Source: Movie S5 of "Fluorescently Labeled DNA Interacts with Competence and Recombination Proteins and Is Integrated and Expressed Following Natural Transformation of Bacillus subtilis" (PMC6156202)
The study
The authors give competent B. subtilis DNA carrying covalently bound fluorescent dyes and follow it by microscopy.

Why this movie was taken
To watch a chromosomal locus after labeled DNA homologous to it is added. Cells (168 amyE::Pxyl-comK, xylose-induced competence) carry parB fused to a fluorescent protein, with a parS site, at thrC; ParB bound to parS marks the locus as a focus. The added thrC DNA carries spectinomycin resistance. The caption names ParB-GFP with DyLight 650-DNA, but its imaging channels (FITC, mCherry) and the text fit ParB-mKate with fluorescein-DNA; red is then probably ParB-mKate and blue probably the DNA (no colour key). Phase contrast is overlaid. Microfluidic chamber, 37°C, 100× lens: DNA 2 h, DNase I 10 min, fresh medium 1 h, then medium with selection antibiotic 16 h; IPTG throughout. One frame per 15 min, 73 frames; no printed clock, start time not stated. Original pixel 0.0643 µm (640 × 640; this file is 600 × 600); no scale bar.

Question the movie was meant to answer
What happens over time to the ParB foci, and to the cells, after homologous labeled DNA is added?

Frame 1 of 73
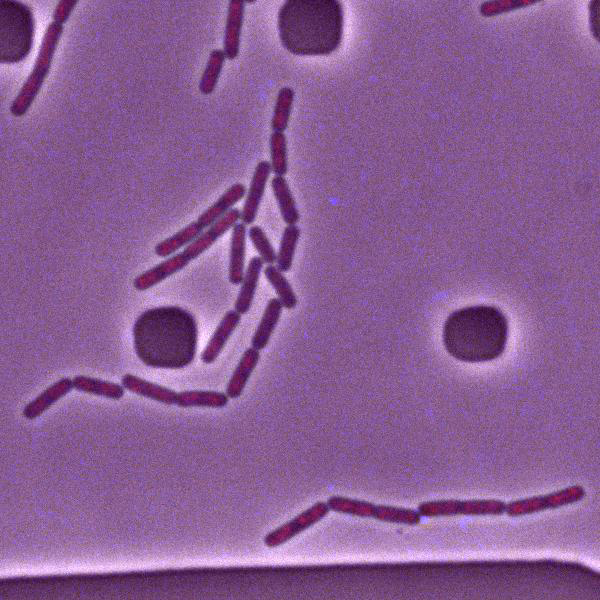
These are *Bacillus subtilis* rods in which xylose drives ComK, the master regulator of competence. ComK switches on the uptake machinery: a pseudopilus helps bring double-stranded DNA to the surface, ComEA binds it, a nuclease degrades one strand, and ComEC passes the other into the cytosol. There RecA pairs the strand with matching chromosome and recombination can replace the resident copy. Here the target is *thrC*, where ParB (probably the mKate fusion) loads onto *parS* and spreads, marking the locus as a focus. If incoming *thrC* DNA replaces the *parS*-bearing segment, a focus should disappear from the recombinant lineage, while the spectinomycin marker should let that lineage grow under selection.

At this point the cells look intact, mostly 3–4 µm long. They lie in end-to-end chains, as daughters that have divided but not separated, and a few longer rods are probably close to dividing. ParB signal fills the cytoplasm, with faint brighter spots in many cells, often more than one, as expected when the locus has been replicated and segregated. The few specks of probable labeled DNA lie mostly in the open medium or beside cells, and one frame cannot tell whether they float or are stuck to the chamber; none is clearly inside a cell. Uptake and *parS* loss therefore cannot yet be claimed, and a weak focus alone is not evidence of replacement.

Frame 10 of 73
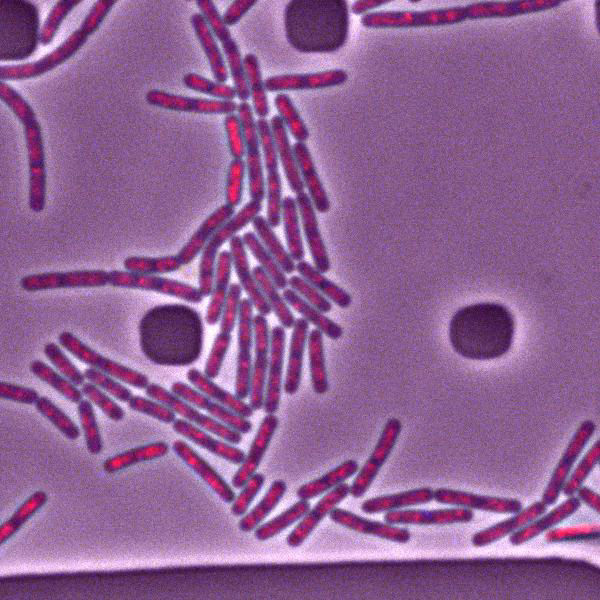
The cells are growing and dividing vigorously over these 2¼ h, lengthening by roughly 14% every 15 minutes, which doubles their mass in about 80 minutes. In other work, ComK overproduced in growing cells blocks division and replication and leaves elongated cells within 3 h [PMC12403567], so most cells here are not yet visibly held by it; nothing in the frames reports competence itself. Daughters elongate, separate at their shared poles and slide alongside each other, folding the chains into side-by-side stacks; the attached population has roughly tripled, though a few loose cells also drift through.

ParB now forms clearer foci, often two to four per rod. Newly replicated *thrC* copies are probably being segregated before division, with some rods holding two unseparated cells. Two neighbours in a chain, sisters from one rod, brighten in ParB from frame 7 as their own elongation slows. No lineage has clearly lost its foci, so *parS* replacement is not yet evident.

The labeled DNA is washed away. Between frames 6 and 8 its diffuse signal falls abruptly in the cell-free medium while the chamber wall stays unchanged, and the specks, which rarely kept their place before, drop to about a third. That is what a switch to DNA-free medium should do, so imaging probably began during the 2 h DNA step. One faint spot seems to overlie a rod in the lower chain, but its position inside is unproven.

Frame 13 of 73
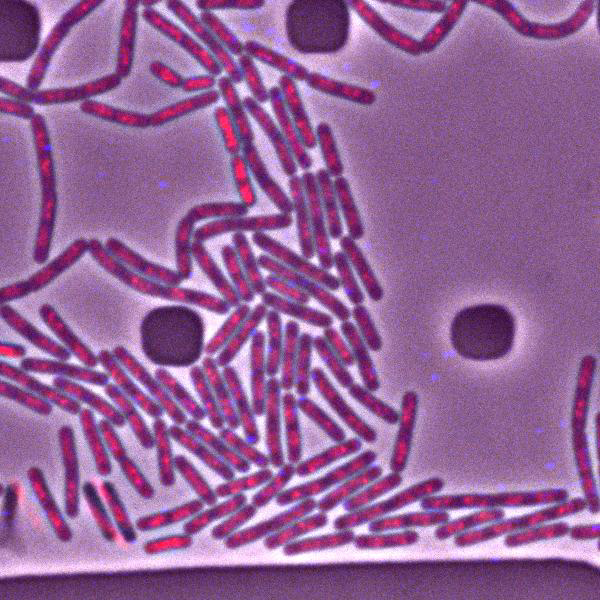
The cells keep growing and dividing at a vigorous pace, with no sign of drug stress. Matched rods lengthen by about half in 45 minutes, and with rods drifting in, the attached population packs into aligned stacks against the chamber wall and pillar. Most rods still carry one or more ParB foci, so *thrC* is still being copied and segregated, and no lineage has clearly lost *parS*.

The two high-ParB sisters have lengthened only by about a tenth and not divided while rods around them grew by half. Slow growth may therefore explain their signal, because continued ParB synthesis is not diluted by division; inherited expression is the alternative.

Probable DNA specks reappeared abruptly by frame 12, but the diffuse DNA signal in the medium did not return, so this is not a fresh supply of dissolved DNA. Refocusing onto the chamber surface, or debris carried in and sticking there, is more likely. About a third stayed fixed between frames 12 and 13, including two in the crowd that cells slid past. Those are probably stuck to the chamber surface, so overlap with a rod is not evidence of uptake.

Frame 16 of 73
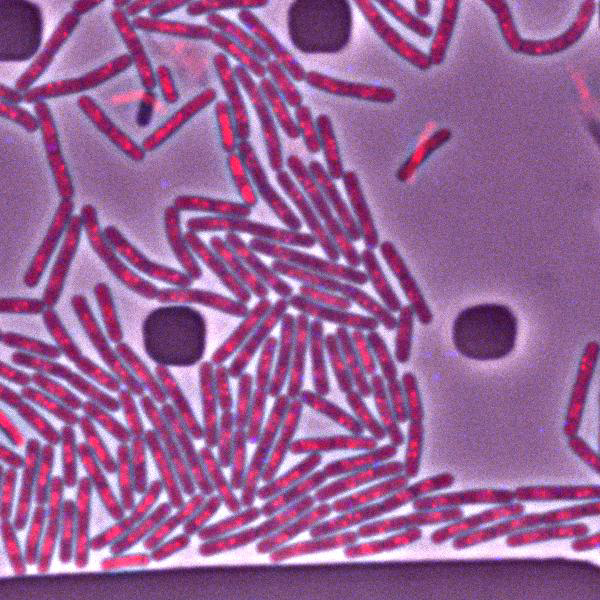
The cells are still growing, but they have begun to slow. Matched rods lengthen by just over a quarter in these 45 minutes, against about half in the 45 minutes before, and the gain shrinks from about 10% in the first quarter hour to about 6% in the last. If DNA was washed out around frame 7, spectinomycin would be due at about frames 12–14, so its block on translation is the likeliest cause; crowding or nutrient supply could also contribute. Rods slide past one another, and the gap beside the lower wall closes as an upright row of rods settles there within 15 minutes. That jump is too fast for growth, so part of the increase is arrival of loose cells.

Most rods still show ParB foci, so *parS* is being retained. Drifting rods that look empty carry their ParB signal displaced beside them because they moved between exposures, so they are not *parS* loss.

The two high-ParB sisters have again lengthened only by about a tenth and not divided, and a third bright cell by the wall is pushed along without obvious growth. This strengthens the slow-growth explanation. In other work, cells leaving competence hold back elongation and division for over 90 minutes [PMC4474612], but nothing here reports competence.

Probable DNA specks are fewer away from the crowd, while several survivors keep their places as cells move past, consistent with DNA stuck to the surface. Uptake remains unproven.

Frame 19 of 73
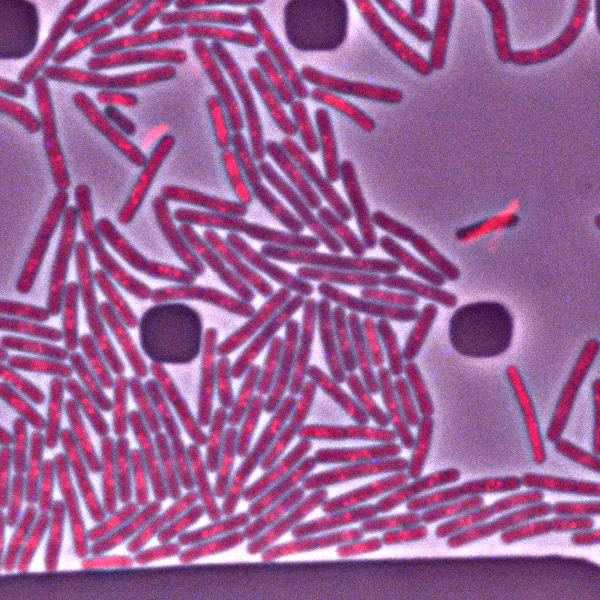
The cells are still elongating but have slowed again, by about 14% in these 45 minutes where the same time earlier gave half. Growth summed over the crowd still pushes it into the remaining free space: the leading rods advance about 2 µm toward the far pillar, and a rod is forced up into the gap beside the near one. The slowing began near the time selection should arrive and has deepened steadily, which fits spectinomycin starving cells of new protein, though limited nutrients in a denser crowd would look similar.

Most attached rods keep ParB foci. They look faint in parts of the central stack, but no line of descent can be followed to complete loss, so *parS* replacement is still unproven.

The two high-ParB sisters and the bright cell by the wall hardly lengthen. A loose rod about 6–7 µm long lies beside the right-hand chain, with high, nearly even ParB signal. It may come from a slower-growing population, or simply have been bleached less than residents imaged repeatedly. Even signal at that level could hide a focus, so it is not evidence of recombination.

Probable DNA specks are few, and none demonstrates uptake.

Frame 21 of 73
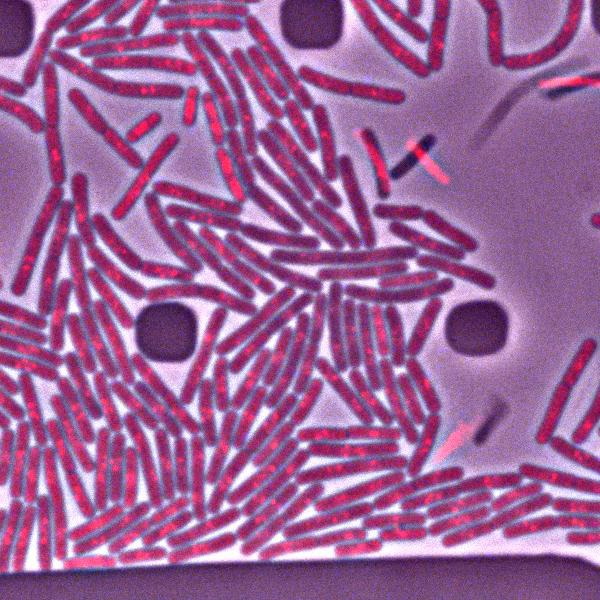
The cells elongate ever more slowly, by about 8% in these 30 minutes, roughly a quarter of the rate during the first three hours. The crowd's leading edge still advances about 2.5 µm, past the far pillar's upper edge, because small gains add up across many cells and the leading rods rotate into free space. A straight rod of about 7 µm at that edge now bends sharply near its middle, probably where a septum has divided it, letting the daughters hinge while still attached. A population-wide decline after the expected arrival of spectinomycin fits a translation block, although nothing reports the drug directly.

Several leading rods, including one of 9–10 µm that may be two joined cells, have low, fairly even ParB with few distinct foci. Earlier dilution by growth or low expression of ParB could hide bound *parS*; replacement remains unproven. ComK also blocks division and lengthens cells in other work [PMC12403567], so long rods alone cannot separate competence from delayed separation. The two high-ParB sisters again hardly lengthen.

Foci and cell outlines blurred in frame 20 as DNA specks brightened, then the reverse occurred. Focus shifts therefore explain at least some speck changes without digestion or new DNA.

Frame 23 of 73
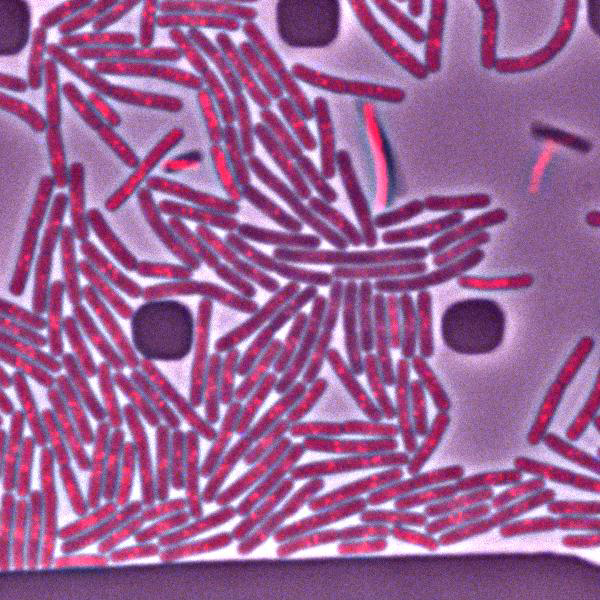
The slowing continues. Rods that can be matched across these 30 minutes, including the leading ones, have lengthened only about 3–7%, against about half in 45 minutes before frame 13, and I see no division among the leading rods. The decline began around frames 13–14 and has been smooth and shared by most cells. If DNA was washed out near frame 7, spectinomycin would have been present from about frames 12–14. It inhibits translation, so slower growth would be expected in cells without the resistance gene, but nutrient or flow changes could also explain it.

Most movement at the front is now rearrangement. The fan of rods swings from pointing toward the far pillar to away from it, while a tilted rod below straightens into the upright row. The bent pair hinges the opposite way at the same joint, supporting two attached daughters.

Faint ParB foci are visible in several leading rods, weakening the case for *parS* loss there. Arriving loose rods again outshine most residents, consistent with residents being bleached, though the two slow-growing high-ParB sisters remain bright. Uptake remains unproven.

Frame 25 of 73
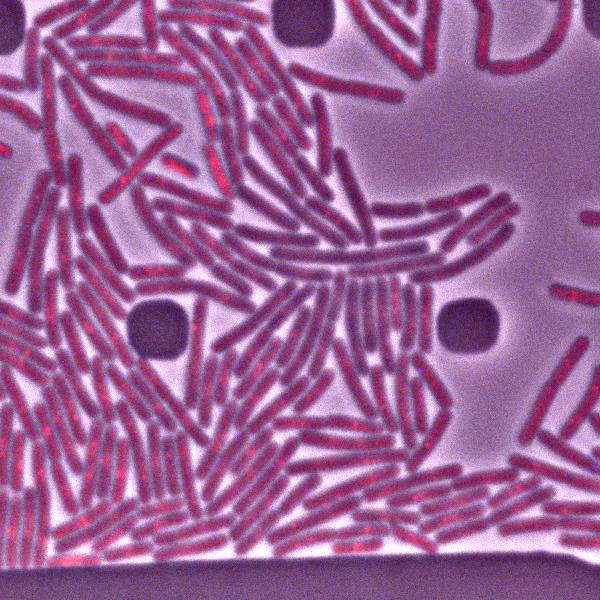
The cells continue to slow. Rods that can be matched across these 30 minutes, including the 10 µm rod at the front and the rod lying across its neighbours, have lengthened only about 3–5%, and no division is evident. The slowdown looks population-wide and persistent, with no lysis. That fits spectinomycin, which usually halts growth by blocking translation rather than bursting cells, although depleted medium would look similar. No lineage yet stands out as a fast-growing candidate recombinant.

Movement at the front is again mainly sliding: one curved rod travels more than 2 µm outward past its neighbours without obvious elongation. A short, high-ParB cell slides along a neighbouring rod, and another pivots within the same gap; neither clearly lengthens.

ParB foci stay visible in frame 24, then soften across nearly all cells together in frame 25 while faint DNA specks appear. As around frame 20, a focus shift explains this better than simultaneous *parS* loss or new uptake.

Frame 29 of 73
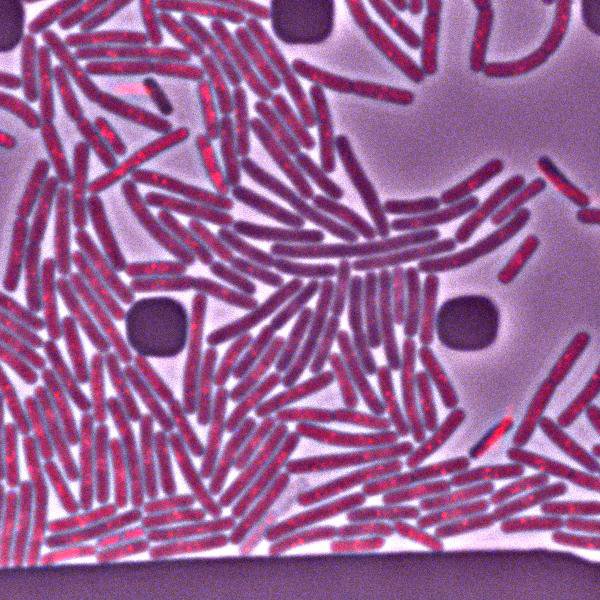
The cells have almost stopped elongating. Over this hour, matched rods, including the 10 µm rod at the front and the rod lying across its neighbours, lengthened only about 3–7%, less per hour than before. Yet several rods now show narrow joints near their middles, so some are probably completing septa started earlier, although sharper focus also makes joints easier to see. Spectinomycin blocking translation still fits, as does nutrient limitation.

One rod in the lower crowd appears to have lysed: between frames 26 and 27 it lost its dense cytoplasm and most ParB signal, leaving a pale, cell-shaped ghost. It is isolated, so a generally lethal drug effect is unlikely.

ParB foci return together in frame 26 as the DNA specks fade, confirming that the earlier softening was a focus shift. Most rods therefore retain *parS*. Some front rods stay dim with few foci, but none is outgrowing its neighbours as a resistant recombinant should. The two high-ParB neighbours still do not elongate.

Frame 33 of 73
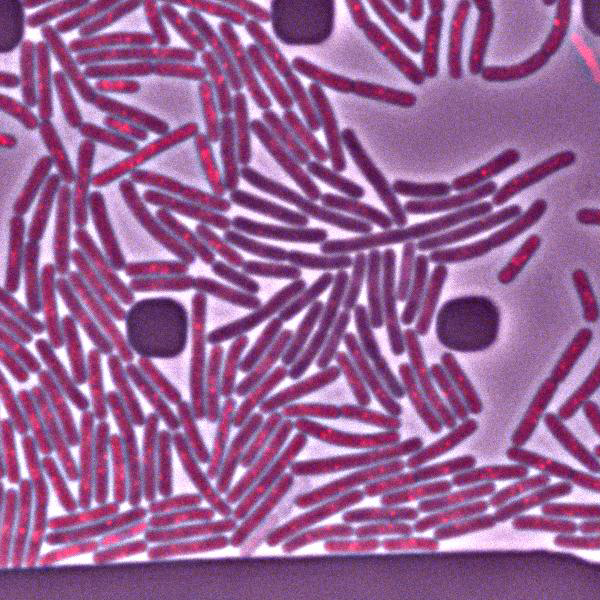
The cells remain nearly arrested. The 10 µm rod at the front and its matched neighbours lengthen only about 3–5% in this hour, and I can identify no new division. A single rod lying in open medium also hardly elongates, so crowding or local nutrient depletion is a weaker explanation than a chamber-wide cause. Spectinomycin blocking translation fits, though that rod may always have grown slowly.

The front nevertheless slides outward by roughly 3 µm, faster in the second half hour. That exceeds any one rod's elongation, so small growth summed across the crowd, stress release and flow probably combine. Loose cells also arrive, including a short, high-ParB cell that settles in the upper gap.

Two rods now look paler than their neighbours yet keep ParB signal: one in the upright row, and one near the lower wall, pale by frame 30 with its ParB mostly toward the ends. Either could have lost cytoplasmic density without lysing, or simply lie at a different height; paleness alone does not show damage. The earlier ghost persists. ParB foci remain widespread, including a sharp one in a leading rod. Other front rods are dim, but none outgrows its neighbours, so no recombinant lineage is evident.

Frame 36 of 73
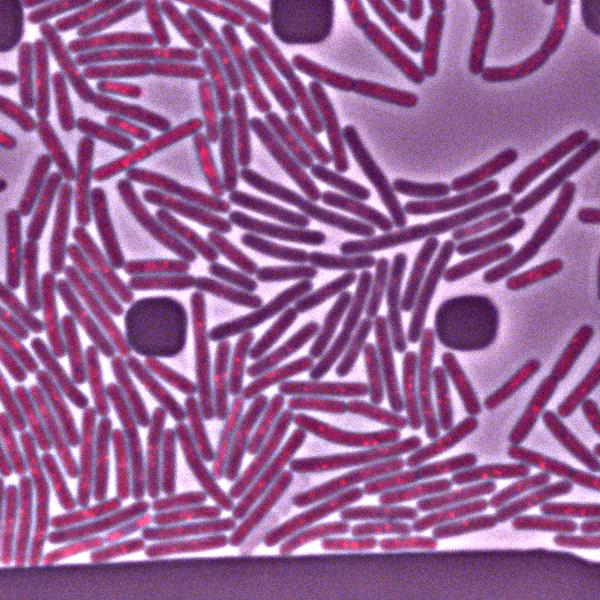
The cells remain nearly arrested; what changes is how they are packed. The 10 µm rod at the front lengthens by only about 3% in 45 minutes, and I see no new division. Sustained translation block by spectinomycin still fits, without excluding nutrient limitation.

Most rearrangement occurs within the first 15 minutes. Three neighbouring rods at the end of the upright row, including the pale one, appear to pivot together beneath the long front rod, while the outermost rods slide outward. Such a sudden shift suggests release of stored crowd pressure, probably aided by flow, rather than growth. Elsewhere a rod leaves the upper colony, and loose rods pass below the pillar, so local counts do not measure proliferation.

The pale front rod keeps its shape and ParB signal, with faint spots. Its paleness travels with it, so it belongs to this cell rather than to its surroundings, but lower density and a tilted or raised position remain hard to tell apart. In the lower crowd another rod starts to pale around frames 34–36 while its ParB signal stays unchanged, so its membrane is probably not yet open to large proteins. ParB foci persist in most of the crowd, and no dim front rod outgrows its neighbours, so recombination remains unproven.

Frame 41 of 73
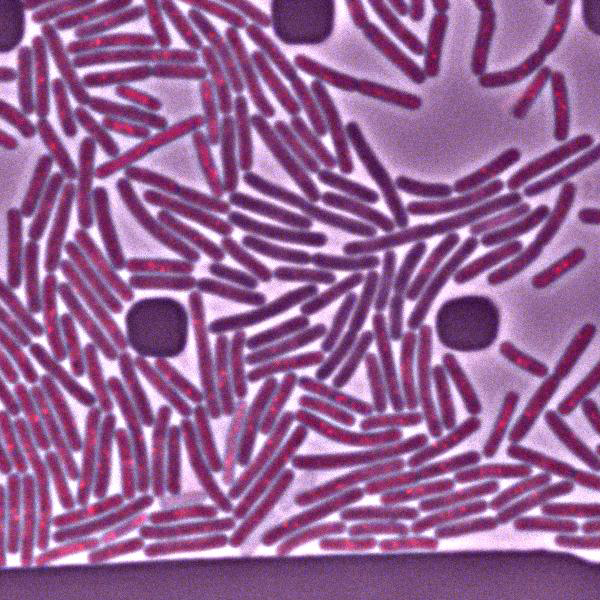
The cells remain nearly arrested, but a minority are now failing. The long front rod lengthens by only about 4–6% in 75 minutes and I see no clear division, still fitting spectinomycin's block of translation.

In the lower crowd, the rod that had begun to pale keeps losing density. Its ParB stays unchanged to frame 37, then falls by about a third by frames 40–41 while the cell keeps its shape. Small contents or water balance therefore go first and protein follows, as expected when a damaged envelope leaks progressively. Near the lower wall, another rod turns abruptly into a pale ghost between frames 40 and 41, indicating lysis. Autolysin activity, prophage induction or prolonged drug stress could cause this; the frames cannot separate them. Lysis is thus no longer a single event, though most cells stay dense.

The pale front rod is different: its shape and ParB signal hold steady, so nothing shows its envelope to be failing.

Surviving cells widely retain ParB foci. Loose rods still drift in, and none of the dim front rods outgrows its neighbours, so *parS* replacement remains unproven.

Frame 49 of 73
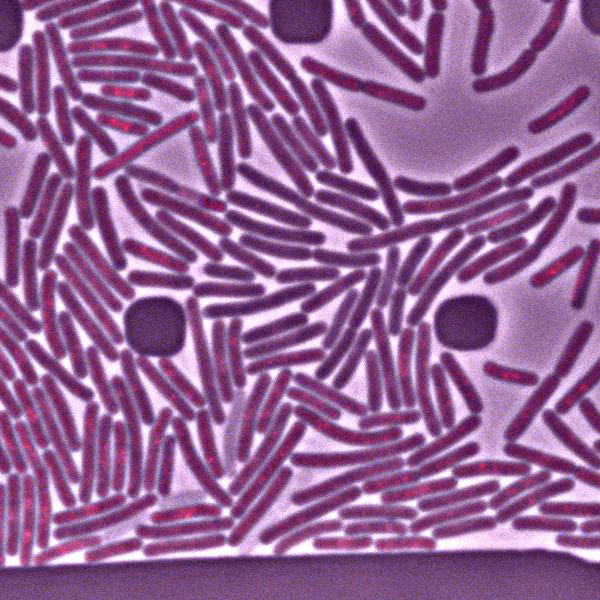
The cells remain nearly arrested, and the failing minority progresses toward lysis. Over two hours the long front rod lengthens only about 5%. Its midpoint joint is now distinct, supporting two attached cells, but I see no clear separation.

In the lower crowd, the pale rod goes on losing ParB and is a ghost by about frame 46; a pale rod near the wall ends similarly. In these two cells paling was a step before full protein loss, probably as a damaged envelope leaked progressively. The pale front rod takes the opposite course: it keeps its ParB and slowly darkens again, so paleness is not always the start of death.

Below the triangular gap, one cell of a joined pair collapses abruptly between frames 41 and 42. Next to the septum it turns pale, while its contents draw back toward the far pole as a dense, ParB-rich mass that tightens by frame 44 and is still there at frame 49. The boundary lies inside the cell, beyond the visible septum, so cytoplasm condensing at one end explains it better than a protected compartment; bright ParB there is not a *thrC* focus.

Surviving rods retain foci, though many look fainter, as bleaching without new ParB synthesis could produce. No recombinant lineage is outgrowing the rest.

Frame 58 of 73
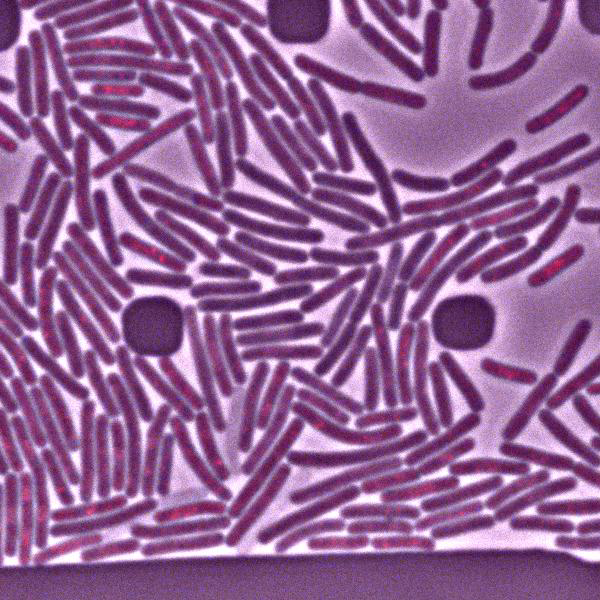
The cells stay close to arrest. Over 2¼ hours the long front rod lengthens only about 3–4%, and a solitary rod below the far pillar shows almost no growth, so a chamber-wide block such as spectinomycin inhibition of translation still fits best. Beside the near pillar, rods next to an older ghost slide up by nearly 1 µm while an upright row tilts. Small residual growth summed across the crowd, with little resistance from the empty cell, could drive this.

Failure has not spread widely. Older ghosts persist and I see no clear new lysis. The formerly pale front rod has darkened almost to the density of its neighbours while keeping its ParB. Either it recovered lost density or it had been lying tilted; in both cases its envelope evidently held. The cell below the triangular gap keeps its dense mass at the far pole, though its ParB excess there has dropped by about a quarter, as bleaching or slow loss would produce.

*ParB* foci have become sparse and faint, but an outer rod shows one in frames 51, 53 and 58 and barely between. A missing focus can therefore reflect the detection limit rather than *parS* loss. No fast-growing recombinant lineage has appeared.

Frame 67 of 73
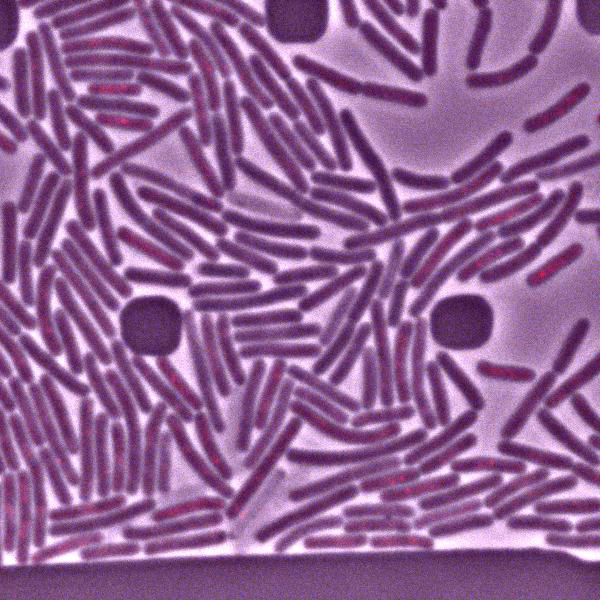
The arrested population keeps losing single cells to lysis rather than resuming growth. Two rods that were dense in frame 61 are pale ghosts by frame 62, one in the central stack and one beside a long tilted rod in the lower crowd; near the second, a small patch of ParB signal lingers for about half an hour, perhaps released protein. Unlike the slowly failing rod, neither showed a pale stage first, suggesting sudden rupture of the wall or membrane; autolysins, prophage or prolonged translation block remain possible causes. They are too far apart to have burst through contact with each other. Another rod, near the centre of the crowd, pales gradually but stays rod-shaped. The front rod that was once pale is now as dense as its neighbours. Lysis therefore continues slowly, although most cells remain dense.

The long front rod lengthens by only about 3% in 2¼ hours, and I see no clear division. Loose rods still pass through; one carrying distinct ParB foci pauses in the open gap, then leaves.

Residents' foci are sparser and fainter, within the detection limits already noted. No resident lineage is growing out, so a spectinomycin-resistant recombinant is still not evident here.

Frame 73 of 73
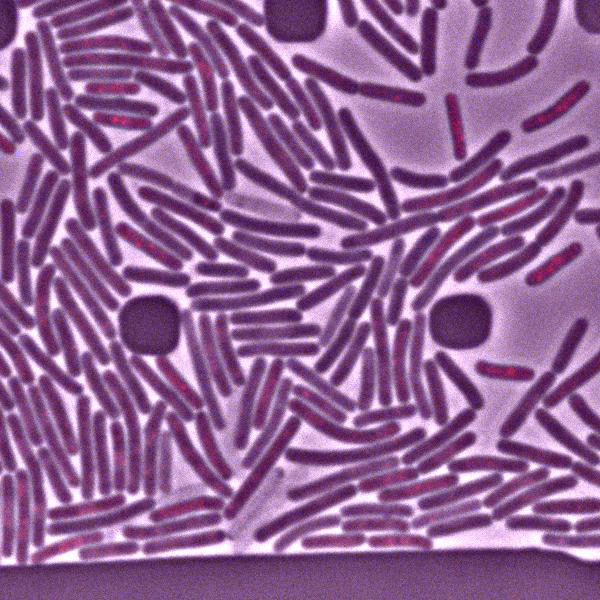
The resident cells end the movie arrested. Over this last 1½ hours the long front rod does not measurably lengthen, I see no division, and no clear new lysis adds to the older ghosts. Spectinomycin blocking translation in non-resistant cells still fits best, with nutrient limitation not excluded.

A loose rod of about 4 µm lodges in the open gap by frame 70 and does not elongate through frame 73, though 45 minutes is a short test. It carries several ParB foci, as do two rods sitting beside the far pillar, so *parS* is evidently retained in these cells. Their stronger signal fits less earlier bleaching than in residents. One of the non-growing high-ParB neighbours also still shows a bright focus.

Overall, growth with replicated, segregating *thrC* foci gave way to arrest and occasional lysis. A probable DNA speck lies beside cells, not clearly inside. No lineage visibly lost *parS* and then grew out, so neither uptake nor recombination is demonstrated here; undetected events remain possible.

